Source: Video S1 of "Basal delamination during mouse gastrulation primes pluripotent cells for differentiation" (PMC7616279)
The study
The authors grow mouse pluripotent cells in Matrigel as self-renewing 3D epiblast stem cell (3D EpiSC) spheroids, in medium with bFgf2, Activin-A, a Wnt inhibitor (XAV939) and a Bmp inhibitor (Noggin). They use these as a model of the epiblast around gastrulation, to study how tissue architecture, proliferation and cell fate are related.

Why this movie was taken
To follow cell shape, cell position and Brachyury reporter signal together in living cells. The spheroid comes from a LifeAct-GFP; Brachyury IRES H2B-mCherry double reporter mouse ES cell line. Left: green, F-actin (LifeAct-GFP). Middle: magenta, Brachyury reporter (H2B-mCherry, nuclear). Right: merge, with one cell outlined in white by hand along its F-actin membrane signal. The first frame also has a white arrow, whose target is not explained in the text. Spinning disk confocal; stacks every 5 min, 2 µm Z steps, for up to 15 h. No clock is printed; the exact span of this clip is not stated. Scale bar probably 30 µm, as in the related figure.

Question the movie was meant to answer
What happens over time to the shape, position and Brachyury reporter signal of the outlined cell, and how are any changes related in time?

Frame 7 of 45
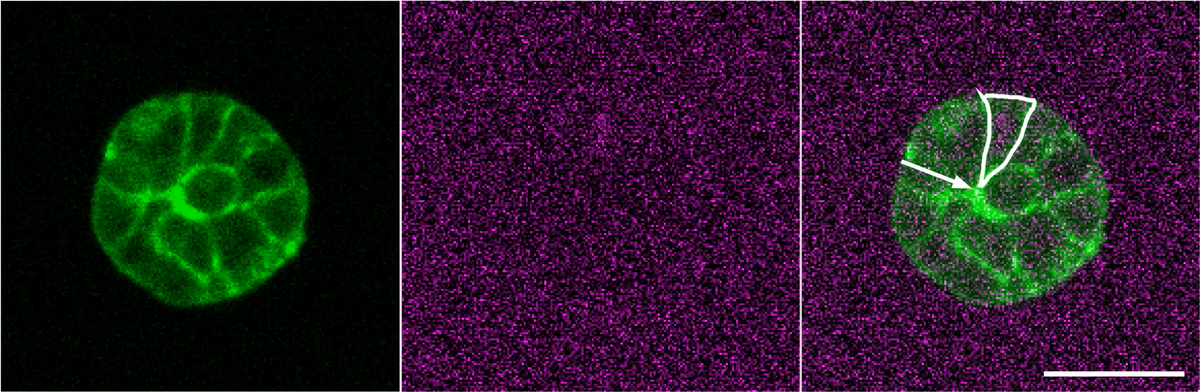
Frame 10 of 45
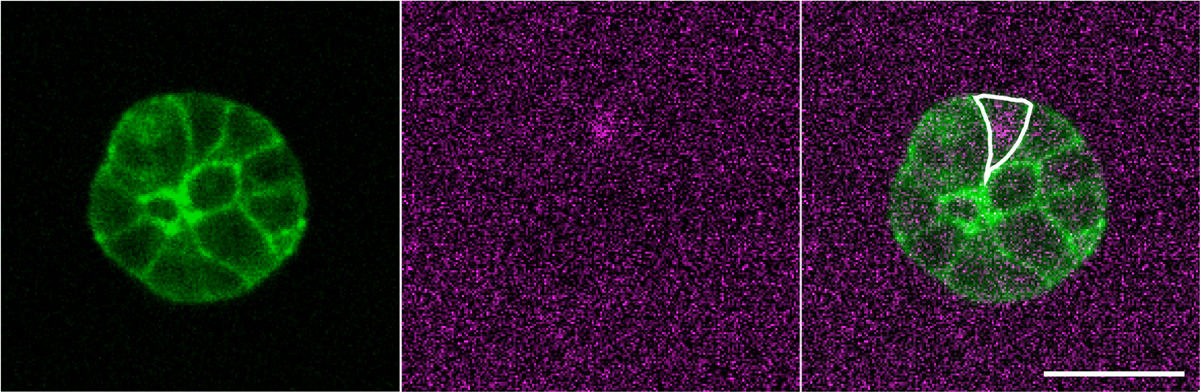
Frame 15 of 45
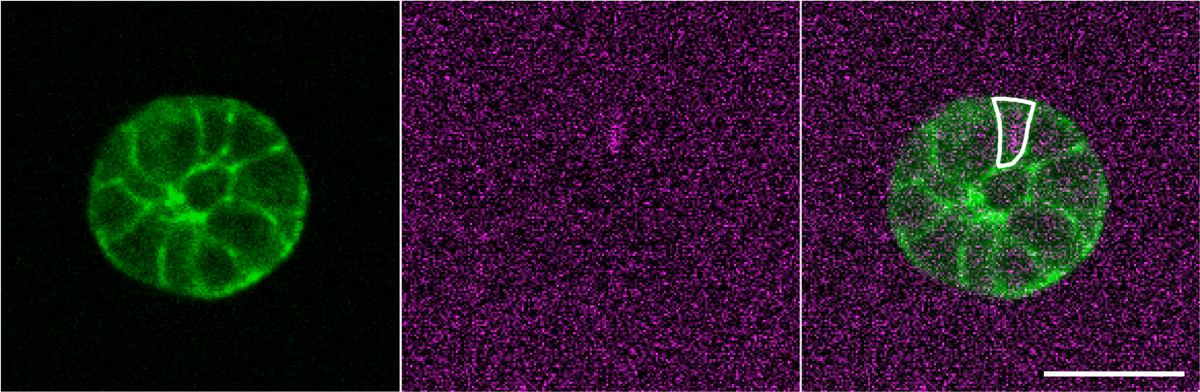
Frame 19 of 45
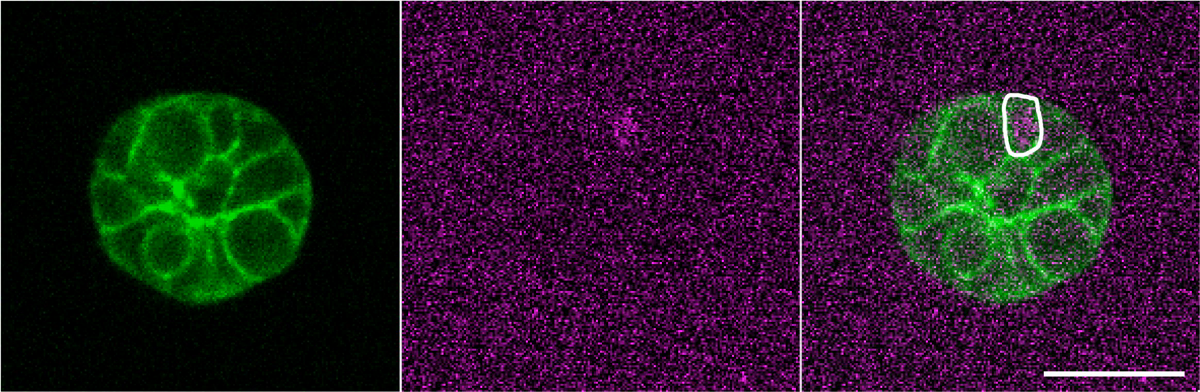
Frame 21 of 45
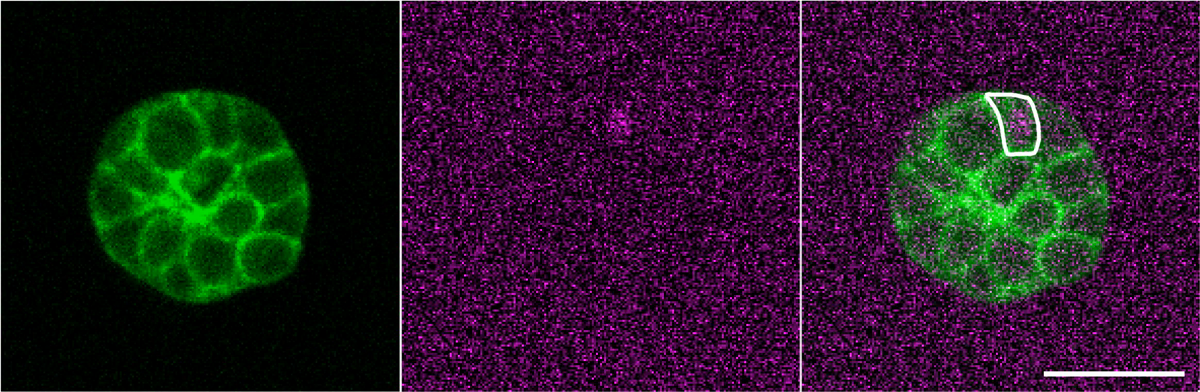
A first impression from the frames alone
Weak reporter onset in a hub-reaching wedge, then apical withdrawal, then most of the reporter accumulation. Frames: faint H2B-mCherry is suspected at frames 6-7 and clear from frame 8, while a thin apical stalk still points to the F-actin hub. The stalk is gone at frame 11. The signal stays low to about frame 24 and is clearly stronger by frames 26-28, when the cell is short and basal. Established: H2B-mCherry lags transcription because it must be translated and mature, and it is stable. Inference: low Brachyury transcription probably starts in an epithelial cell, and loss of apical contact may permit or reinforce a second, stronger phase. A slow ramp from a single activation, plus focus changes, could give the same curve.

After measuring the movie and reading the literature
Faint Brachyury reporter seen before one cell detaches
In the one cell followed, in one displayed image plane, a faint signal reporting the Brachyury gene appears around the last frames in which the thinning cell still reaches the centre of the cell ball, stays low for about 80 minutes, and more than doubles after the cell has let go and rounded up at the outer edge.

The paper uses one cell to show that an epithelial cell constricts, leaves the lumen, becomes basal and then raises Brachyury. This is 1 of 1 cell in 1 movie, and the decisive tests (full stacks, an apical marker, a fast transcription readout, blocked detachment) cannot be run here.

What speaks against the first reader comes first. The authors' trace of this cell, Fig 3H, is almost flat at 25 min and its early step is about 10% of the final rise, against 35% in the movie. The nuclear void in the actin channel deepens during both rises, so more nucleus entered the plane at those times. Frame 6 is weak on two of three measures. Contact at frame 7 depends on how the hub is drawn, and the stalk is not cleanly gone at frame 11: the gap flickers until frame 12.

What remains is still substantial. A compact nuclear spot stands 6-7 standard deviations above the same search in rotated outlines at frames 6-7, inside a wedge that touches the hub at every threshold at frame 6. The authors' arrow marks the tip through frame 7, and their own apical length is still about 2 µm at 25-50 min. With void depth as a covariate the early step stays at 43-49 units (SE 5-8) and the late ramp at 81 (SE 4). The signal is nearly flat in frames 8-24 and more than doubles by frames 36-45; two ramps beat one even with autocorrelated errors, by a smaller margin.

So it is seen that, in this plane, faint reporter appears around or just before the apex retreats, and that most of it comes after the cell is short and basal. The late part is already plotted in Fig 3H. The early part is not described, though it fits fixed-cell counts: 21 of 200 Brachyury+ cells were epithelial or constricted, and 17 of 25 kept a polarised Golgi.

Cause is untested. One slow activation seen through reporter delay, or activation permitted in a second phase by detachment, would both fit. The 25-min lag between plotted contact loss and the rise is short for a new round of transcription, translation and maturation (inference). The population experiments showing more Brachyury after delamination over a day or two are not contradicted. The claim is kept to this cell: its reporter probably came on weakly before it left the lumen.

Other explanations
1) Focus or nuclear movement. For: void deepens with both rises; small early step in Fig 3H (call 19C). Against: both steps remain with void as covariate and at matched void (0.62-0.67: 11-17 in frames 3, 4 or 6-type frames v 46-73 in frames 8-24); no jump in plane (call 19F). Void is an imperfect depth proxy. Sole cause of the early step 0.2, of the late rise 0.05; contributor, likely.
2) One slow activation seen through reporter delay and stability. For: one cell, noisy trace; the BIC margin shrinks from 29 to about 11 with autocorrelated errors. Against: near-flat frames 8-24. About 0.35. It does not contradict onset before detachment.
3) Detachment first, then activation (the paper). For: large rise plotted from 115 min, after apical length zero at 90 min; 2/37 then 41/106 basal cells Brachyury+ at 24 and 48 h. Against: reporter at about 30-35 min in a wedge reaching or almost reaching the hub; a 25-min lag is short for transcription, translation and maturation (established knowledge, not measured here). About 0.25 for this cell's first onset.
4) Apex hidden out of plane by the rounded neighbour, so frames 8-12 withdrawal is only apparent. For: round profile beside the hub from frame 4; authors exclude cells under mitotic cells from basal counts; their apical length is non-zero to at least 50 min; the gap flickers. About 0.5; it would lengthen the reporter-before-detachment interval.

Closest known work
Nearest opened: PMC7616279 (source): same cell, with late rise after contact loss plotted and Brachyury+ lumen-contacting cells counted in fixed samples. Left as new: only the timing of faint reporter against in-plane apex retreat in this one cell. PMC4171571 (opened, passages): live mouse ES cells with Bra::GFP; Wnt reporter rises before EMT; the abstract says EMT initiates the process and Bra fuels it; 2D, no lumen contact timing in the passages read. PMC10171865 (opened, passages): live apical constriction and ingression in mouse streak; passages returned concern constriction, not Brachyury onset. Not opened, abstract openings only: PMC6176930, PMC4987683. Rivera-Pérez & Magnuson 2005 is known here by title alone, from a reference list.

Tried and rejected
Clipping as source of the steps: rejected (call 19D). Peak-search bias: rejected by rotated controls (19A). Plane jump at frames 6-8: not seen (19F). Outline area: weak correlation, r=0.22 and 0.23 (35). Focus as whole cause: both steps survive the void covariate (38). Autocorrelated errors: two ramps still preferred, with smaller margin (38). Clean loss of the stalk at frame 11: not supported, gap flickers to frame 12 and depends on threshold (38). Permanent withdrawal of the tip: not shown, frames 41 and 45 approach bright actin again (19E, 38). Reporter from frame 1: only a hint (frame 4), not claimed. First script failed on import.

